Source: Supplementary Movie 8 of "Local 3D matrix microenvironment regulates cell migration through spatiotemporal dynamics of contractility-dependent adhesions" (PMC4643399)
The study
The authors polymerise rat-tail collagen I gels at different temperatures to obtain different fibril architectures, place human foreskin fibroblasts (HFFs) inside them, and study cell-matrix adhesions and migration by live imaging.

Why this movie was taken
It follows an adhesion and the matrix near it together in a migrating, untreated HFF in FB16 collagen (polymerised at 16 °C, containing bundled fibrils). EYFP-paxillin, an adhesion protein, is green in the left panel and white in the right panel; fluorescent collagen is red, left panel only. Arrows drawn on the right panel are tracking vectors: green for the adhesion, red for the ECM. The 3D adhesion images in this study are deconvolved, filtered projections of Z-stacks. Frames are 30 s apart, 30 min in total; the file repeats frames (180 frames, about 66 distinct). No clock or scale bar is visible in the first and last frames. A companion movie has the same layout in another gel type (HR, 37 °C); the gel here is taken from the caption and file order, as no label names it.

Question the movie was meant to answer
How does an adhesion move over time relative to the collagen next to it?

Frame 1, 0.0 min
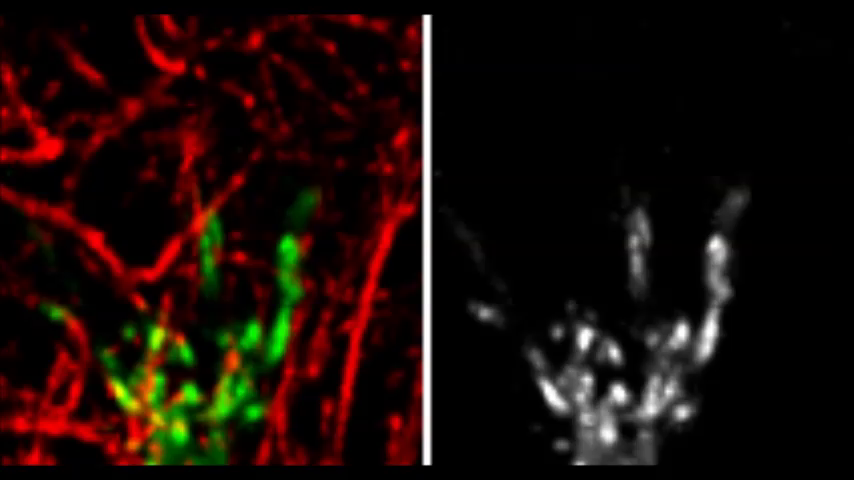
A human foreskin fibroblast is extending a branched protrusion into collagen, gripping it at adhesions marked by EYFP-paxillin. Paxillin is a cytoplasmic scaffold recruited to clustered integrins; it reports where adhesion complexes assemble, not how much force they carry. From other work, integrins bind the collagen outside while talin and vinculin couple them to actin inside, so actomyosin contraction pulls inward on the fibrils. What follows depends on the matrix: a fibril that yields travels toward the cell with its adhesion, one that resists lets the adhesion hold and the cell advance, and a slipping linkage lets the adhesion slide over collagen that stays put. Tracking both partners is meant to tell these apart.

The protrusion is already well attached. Short, bright adhesions crowd its base, above a diffuse signal that is probably cytoplasmic paxillin in the cell body, while longer adhesions run outward along two slender extensions, as expected if they align with fibres or with the line of pull. Several basal adhesions coincide with collagen, and the central outer one meets a thick bundle that bends into a V ahead of the cell. Projection could superimpose structures at different depths, so shared movement will be better evidence of attachment. One frame cannot show whether that bend reflects pulling or how the gel set.

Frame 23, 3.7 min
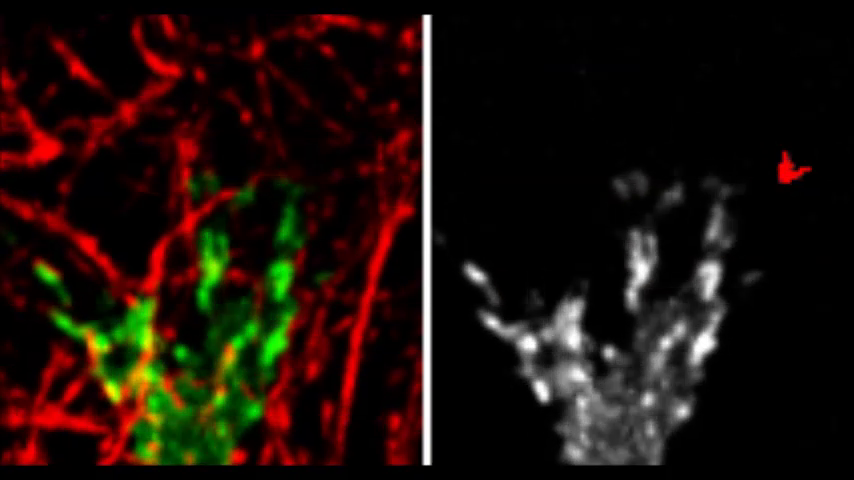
The fibroblast is building new grip ahead of its established adhesions and already pulling in the collagen it reaches. Faint paxillin spreads between the tips of the central and right extensions by about 2.5 min, then resolves into small patches by 3.7 min. This probably reflects a thin membrane sheet pushing out, with nascent adhesions left where integrins engage fibrils. Paxillin also brightens in the central adhesion and extends along collagen at the left of the base up to the V of the thick bundle.

That bundle responds: its V sharpens and dips slightly toward the cell as its near right arm steepens. Fibrils ahead shift back toward the cell while those beside its base shift forward, opposite directions that stage drift could not give, so pulling is likely even if the initial bend predates it. The bright parts of the right extension's adhesions lie closer to the cell body, through either sliding or loss at the outer end. The tracked collagen, beside the tip of this extension, steps mostly sideways toward it. No adhesion track accompanies it yet, so their coupling cannot be judged.

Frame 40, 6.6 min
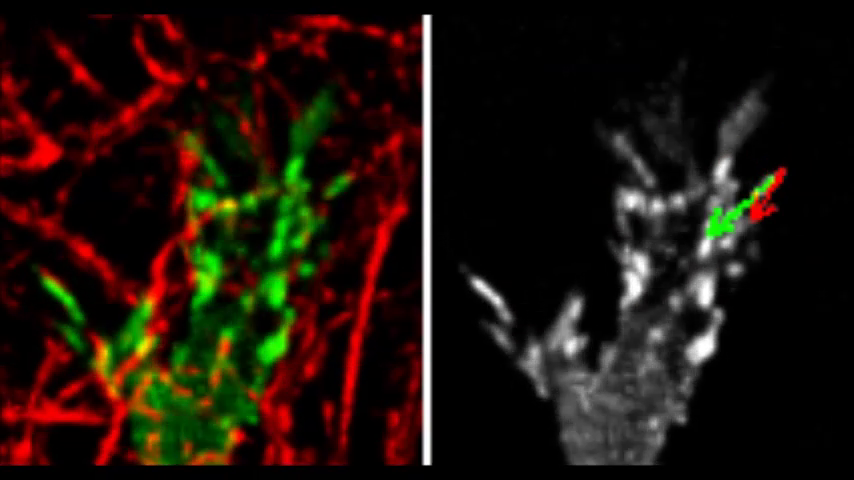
The fibroblast advances by laying new grip beyond the old, while the collagen on both sides is drawn in toward it. Paxillin streaks and loops form around the outer right extension from about 5.1 min, then a faint fan spreads well ahead by 6.1 to 6.6 min, probably thin membrane pushed out by actin assembly. Behind it, the scattered patches brighten and join into a row bridging the central and right extensions, partly along the thick bundle's outer arm, as expected if integrins cluster where fibrils offer ligand. Older central and right adhesions barely shift, so they probably serve as anchors. Since the start, fibrils ahead have moved back and those beside the base forward, while the straight bundle on the far flank stays put; contraction fits this, and drift does not.

The matrix track points sideways toward the extension at first, then turns toward the cell base by 6.6 min, when a new adhesion appears beside it with its first vector. Both point inward, the adhesion's longer. That could mean slip, fibril stretch or paxillin still assembling, but one step in a newborn adhesion cannot decide.

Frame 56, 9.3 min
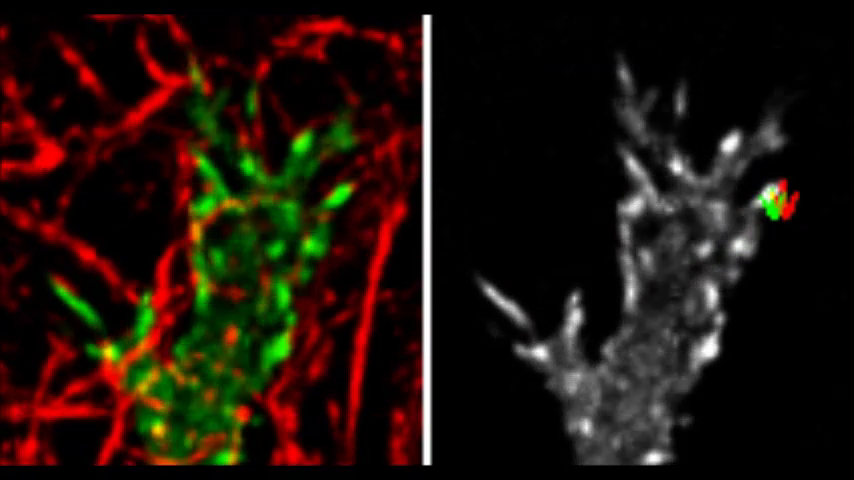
The tracked adhesion and its neighbouring collagen are pulled inward together and then slow, which strengthens the case that they are coupled. Both vectors still point toward the cell at 7.1 min and nearly overlap, then shorten sharply. Each has travelled about a third of the adhesion's length toward the cell, and the gap between them hardly changes, so the slight divergence of the short arrows from 7.9 min is probably within tracking error. The arrows exaggerate: the real steps are many times smaller. Collagen on the far flank scarcely moves, so this pull is local. Meanwhile the adhesion's paxillin roughly doubles into a compact patch, so it is strengthening rather than letting go; the fibrils may have tightened until they resist, though weaker contraction would look similar.

Ahead, the broad fan on the right extension bends sideways, then condenses by 8.4 min into a bright adhesion and a fainter branch, while new streaks reach far forward. Behind, diffuse paxillin fills between the extensions as the cell body probably advances. The older central adhesions thin and dim, so the anchors I proposed earlier are temporary, although the large basal right one persists.

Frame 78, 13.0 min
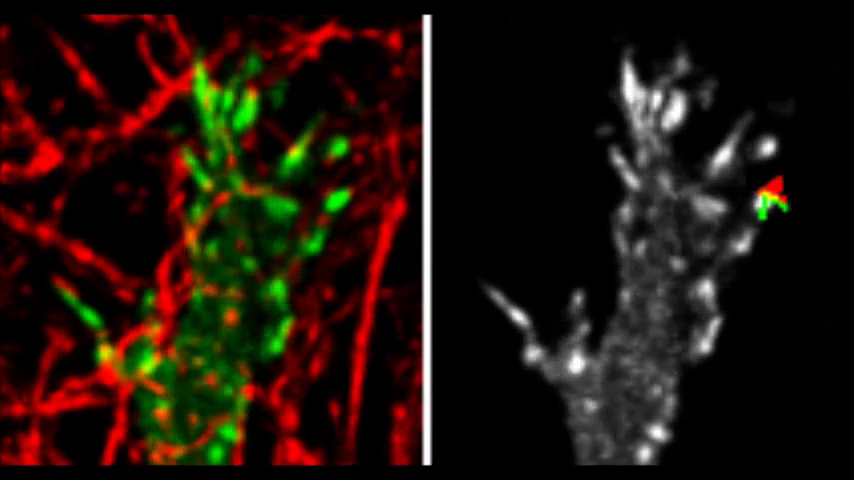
The tracked adhesion and its collagen are pulled to their most inward position so far, then stop and hold. The slowdown in my last note was temporary: at 9.9 to 10.4 min both vectors point inward again, the adhesion's longer, yet by 11.1 min each has moved about the same distance, roughly a quarter of the adhesion's length. Neither springs back. The vectors that swing outward at 11.1 min, disagree at 11.8 and 12.3 min and turn forward by 13.0 min stand for steps of only a few per cent of its length, so most of that scatter may be tracking error. The adhesion stays bright, as if the pull and the fibrils' resistance now balance. After 11 min collagen on the right flank and behind begins to creep forward while that ahead stays still, so the cell may be starting to draw the matrix up from its rear.

Meanwhile the fibroblast shifts its newest grip to the central protrusion, where faint streaks thicken into a bright cluster beside the thick bundle, probably as integrins engage it. Further right, a thin forward extension fades by 12.3 min, but the adhesions behind it persist, the outermost condensing into a compact patch. Diffuse paxillin fills the former dark gap behind the front.

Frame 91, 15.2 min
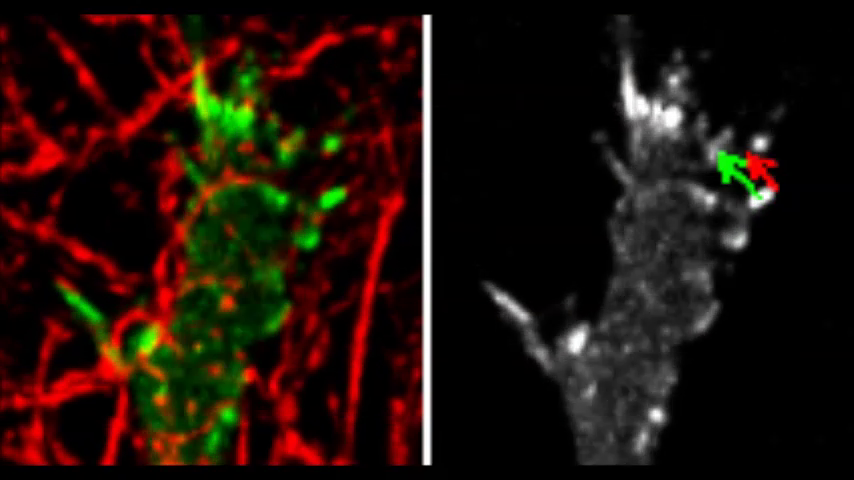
The fibroblast's strengthening front is drawing the matrix up from behind, and the tracked adhesion begins to slide toward the cell axis while holding its grip. Collagen behind and on the right flank moves forward by nearly a third of the adhesion's length, while that ahead moves slightly back; such convergence favours pulling over drift. At 13.3 to 13.7 min the adhesion's vector points toward the cell while the collagen's points away, and they still differ at 14.2 min, but these steps are tiny. Both then turn forward, and by 15.2 min they lengthen and run nearly parallel, slanting toward the central protrusion. This shared step fits coupling, but as the flank moves forward too it is not proof of a private link. The bright adhesion has shifted only a sixth of its length, mainly sideways, slightly more than its collagen.

At the front, paxillin concentrates into a row of short, bright adhesions beside the thick bundle and a thin spike lengthens ahead. Behind it, the cell body swells into a rounded front beneath a curved collagen fibre, which may confine it. The streak between the central and right protrusions breaks up, and the basal right adhesions dim, so that anchor now seems temporary too.

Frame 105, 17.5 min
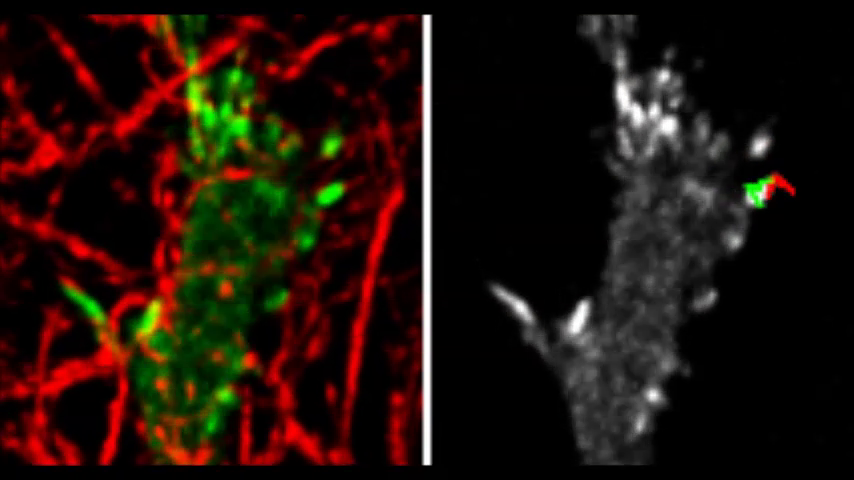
The tracked adhesion and its collagen briefly part direction, then settle into small steps while the grip holds. At about 16 min the adhesion's vector points toward the cell axis and the collagen's points forward. Both then shorten, apart from one outward collagen step at 16.7 min. The adhesion stays bright and moves forward by only about a tenth of its length. Around it, collagen on the right flank creeps forward a little more and that behind the cell considerably more, while collagen ahead stays still, so the pair probably rides a matrix being gathered toward the front. Slip, or a neighbouring fibril moving independently, could explain the mismatch, although the steps are near the limit of tracking.

Meanwhile the fibroblast remodels its front. The compact row beside the thick bundle breaks into many smaller adhesions by 17.5 min, and paxillin spreads at the tip of the leading spike from 17.2 min, probably as new membrane explores collagen. Behind, the lobed cell body becomes a smoother column, its diffuse paxillin merging with the front. Adhesions along its right flank dim or shrink, while the left basal pair persists, its inner member carried forward with the surrounding collagen.

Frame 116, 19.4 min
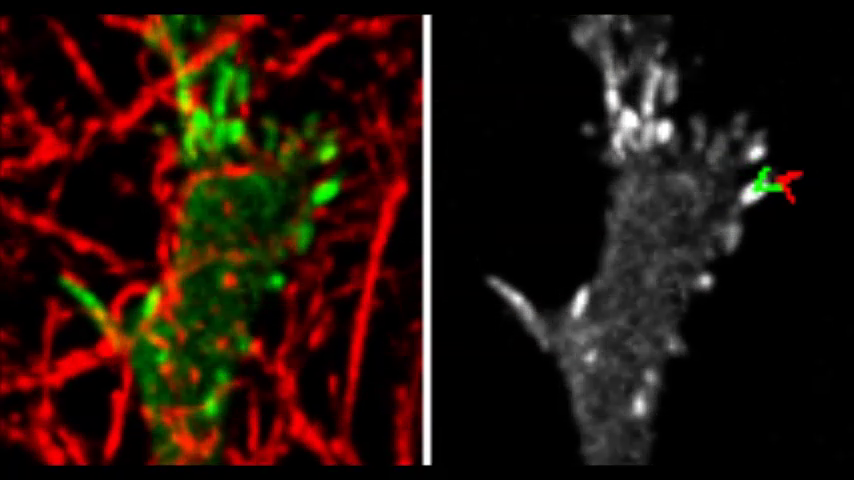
The tracked adhesion slides toward the cell axis more than its collagen does, as if contraction loads a grip that has some give. By 18.2 to 18.5 min both vectors point inward, the adhesion's much longer. At 19.0 min the adhesion's swings forward while collagen's stays inward, then both shorten and point inward by 19.4 min. Over the interval the adhesion moves sideways by about a sixth of its length, but the tracked collagen hardly shifts that way, so the gap between them widens. The adhesion remains bright and, if anything, slightly larger, so slip, paxillin turnover within it, or stretch of the fibrils between the two points fits better than rigid coupling or release. Collagen behind and on both flanks continues forward, and the left basal pair's inner member rides with it.

Meanwhile the fibroblast consolidates its front. The many small adhesions resolve into a bright basal cluster with longer, nearly parallel streaks running forward, probably as some mature along tensed actin and fibrils. Between this front and the tracked adhesion, small patches form a faint radiating fan; one brightens at 18.5 min but fades by 19.0 min, suggesting nascent contacts that fail to stabilise. One right-flank adhesion shrinks to a dot, while the left basal pair persists, its inner member thinner.

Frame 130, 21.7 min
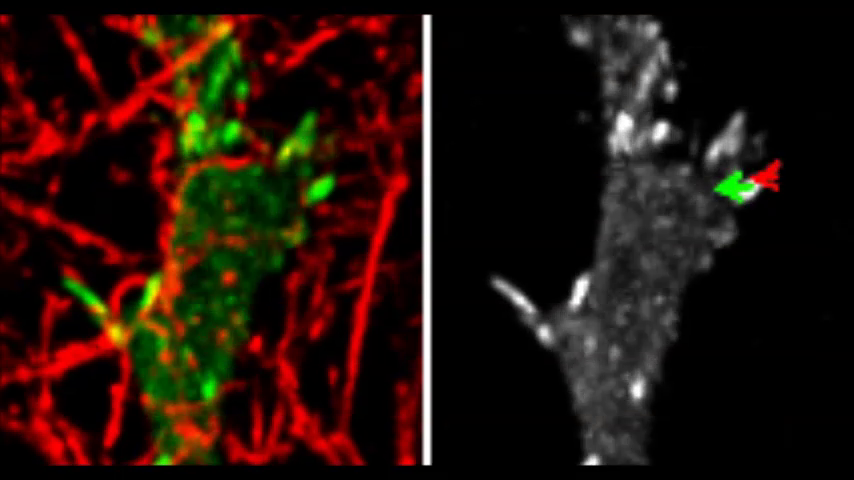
The tracked adhesion keeps sliding toward the cell axis, and with its collagen it creeps slightly forward as the grip holds. At 20.2 min the adhesion's vector points toward the cell axis while the collagen's short one slants forward. Both turn mostly forward at 20.9 min, then by 21.7 min both point inward again, the adhesion's longer. The adhesion stays bright and large, so contraction on a linkage with some give still fits best, although tracking error probably adds to the directional scatter. Collagen now moves forward on all sides, for the first time including that ahead of the cell, and by more than the tracked pair; the pull has probably moved further forward, though some stage drift cannot be excluded.

The fibroblast redistributes grip around the adhesion. The bright patch just ahead fades by 20.9 min, while neighbouring fan patches lengthen and merge into one streak overlapping collagen, so some of the contacts I thought were failing do stabilise, probably by aligning along a fibril. Meanwhile the central cluster thins to two main spots and its forward streaks dim and fragment, making their maturation short-lived. The right-flank dot fades, but the left basal pair persists, with paxillin brightening at the outer member's base.

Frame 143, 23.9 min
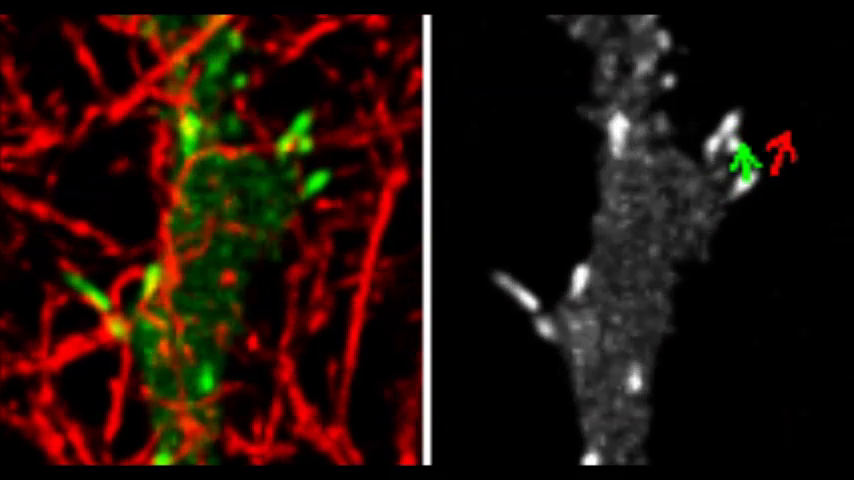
The tracked adhesion and its collagen travel forward together, but so does the collagen all around them, so this shared excursion says little about a private coupling. At 22.1 to 22.4 min they disagree: the adhesion's vector points inward and forward while the collagen's points away from the cell. From 22.9 min both turn forward, and at 23.3 to 23.6 min they are nearly parallel and similar in length, before the adhesion's shortens at 23.9 min. Each advances by about a quarter of the adhesion's length, and collagen ahead, behind and on both flanks, including the distant straight bundle, advances by about as much; the left basal pair's inner member is also carried forward. The cell may be pulling the whole surrounding network from further ahead, but motion this uniform could equally be stage drift. The adhesion itself begins to shrink from about 23 min, so its grip may be starting to weaken.

Just ahead, the merged streak splits into two bright, compact adhesions. The central cluster loses its right spot while its left one lengthens, and small right-flank patches fade. The cell body's rounded front and the curved fibre over it also advance, the fibre slightly more than the field.

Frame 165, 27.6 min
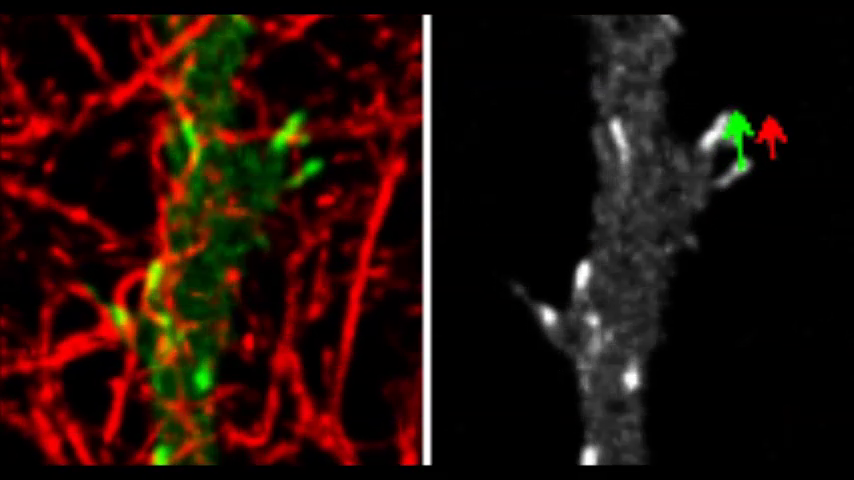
The tracked adhesion continues forward beside its collagen while it keeps shrinking. At 24.6 min the adhesion's vector points forward while the collagen's points toward the cell axis; at 25.1 min both slant inward and forward. They separate again at 25.8 min, then realign forward, nearly parallel by 27.6 min with the adhesion's longer. Much of this advance is again shared by collagen ahead and on both flanks, though that behind now lags; the unevenness suggests the pull lies further forward, rather than drift alone. The adhesion has become a narrower, dimmer streak, so paxillin loss or reshaping could also account for part of its apparent movement.

The fibroblast redistributes its grip as its body advances. The two contacts ahead merge into one smaller streak, probably along a fibril, while the central adhesion narrows. Diffuse paxillin becomes continuous past the curved fibre, whose arch flattens as it too moves forward, so the body has probably slipped by that constraint as its right flank narrows. The outer left basal adhesion withers to a thin remnant by 27.6 min while its base stays bright, so even that long-lived anchor is being dismantled.

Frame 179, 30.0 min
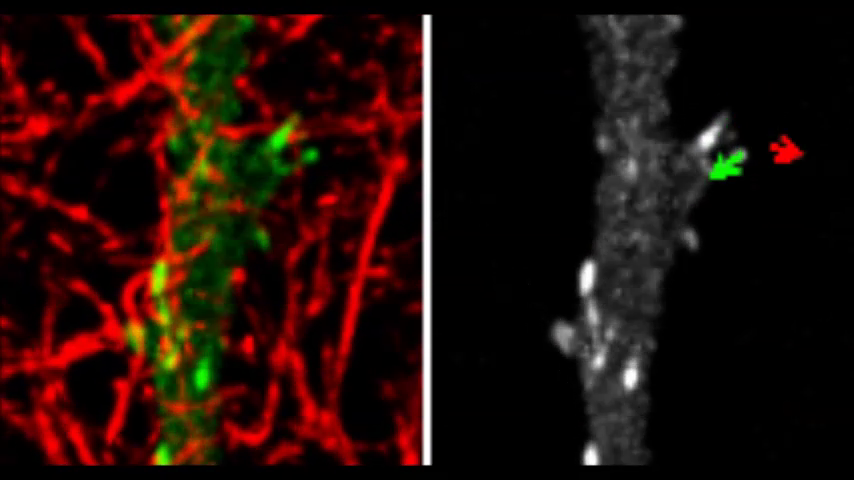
The tracked adhesion makes one more sustained move with its collagen as its paxillin dwindles. From 28.5 to 29.2 min both vectors run forward, nearly parallel and similar in length. Collagen elsewhere has almost stopped, so this is the clearest local shared motion since the early inward pull, and it is not just paxillin reshaping, as I had allowed; the fibrils are probably recoiling or being drawn toward the front. The adhesion advances about twice as far as its collagen, however, and it has shrunk from a streak to a small outer dot, so turnover probably adds to its motion. Both vectors shorten by 29.7 min, and at 30.0 min the adhesion's points toward the cell and the collagen's away, but these are very small steps in a single image and the gap between them hardly changes. A weakening link is possible; a separation is not shown.

The fibroblast is dismantling other contacts too: the central adhesion fades to a faint spot, and the outer left one loses its thin extension, rounds up and dims. Its inner partner persists, and a small right-flank contact forms. Over the movie the adhesion kept step with its collagen lengthwise, while sliding toward the cell axis relative to it.

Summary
The fibroblast grips collagen through integrin adhesions reported by paxillin. Actomyosin probably pulls on these grips, and the matrix yields. Early on, the bent bundle ahead sharpened (0–3.7 min), while fibrils ahead moved back and those beside the base moved forward (0–6.6 min), as contraction predicts. New contacts formed ahead, and by 9.3 min diffuse paxillin filled the space behind them as the body advanced. The tracked adhesion, appearing at about 6.6 min, was pulled inward with its collagen until about 11 min, then held while bright. From 11 min collagen behind and on the right flank moved forward, and by 19–22 min collagen ahead did too. The front assembled and broke up clusters (13–22 min) above a rounded body under a curved fibre. The tracked pair then moved forward, at first with the whole field (21.7–23.9 min) and finally on its own (27.6–30.0 min). The adhesion shrank from about 23 min to a dot at 30.0 min, by which time the body was a narrower column past that fibre. Most early anchors were dismantled, and bright adhesions fell from about 26 (11 min) to 9 (30 min).

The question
The movie answers partly. Along the cell's length the adhesion and its collagen kept step: both moved inward by about two-thirds of the adhesion's length (6.6–11.1 min), then forward by about one and a half lengths by 30.0 min. Sideways they did not: the adhesion slid toward the cell axis relative to the collagen by about two-thirds of its length, mostly between 11 and 23 min, which shows slip or stretch of the fibrils between. Most of the forward travel was shared by collagen across the field, so the best evidence for local coupling is the inward pull, when the far flank barely moved, and the last advance, when the field was nearly still, though the adhesion then outran its collagen. Opposed arrows mostly mark steps near the tracking limit, because the arrows are magnified many-fold. In the companion HR movie the tracked adhesion retracts toward the cell several times as far as its collagen, so coupling looks tighter here; one adhesion per gel cannot make this general.

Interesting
1. A curved collagen fibre caps the rounded cell body at 17.5 and 21.7 min; diffuse paxillin is continuous past it by 27.6 min, while the fibre itself moves forward. It may be a gate that slows the bulky body, perhaps the nucleus. Confidence is moderate for confinement, low for the nucleus. Test with a nuclear label, 3D imaging and laser cutting of the fibre.

2. The bundle's V at 0.0 min is lost by 9.3 min, with collagen running along the body's flank. The cell may pull or push bundles into line, creating a track. Confidence is moderate that collagen rearranges, low about cause. Test by tracking fibrils in 3D with and without myosin inhibition.

3. Collagen first converges on the protrusion, then moves forward, beginning behind and beside the cell (11 min) and reaching that ahead last (19–22 min). The centre of pulling may travel forward with the front. Confidence is moderate for the sequence, low for its cause, because the uniform part (about 19–24 min) could include stage drift. Test with beads far from the cell as a fixed reference, and with local myosin inhibition at the front.

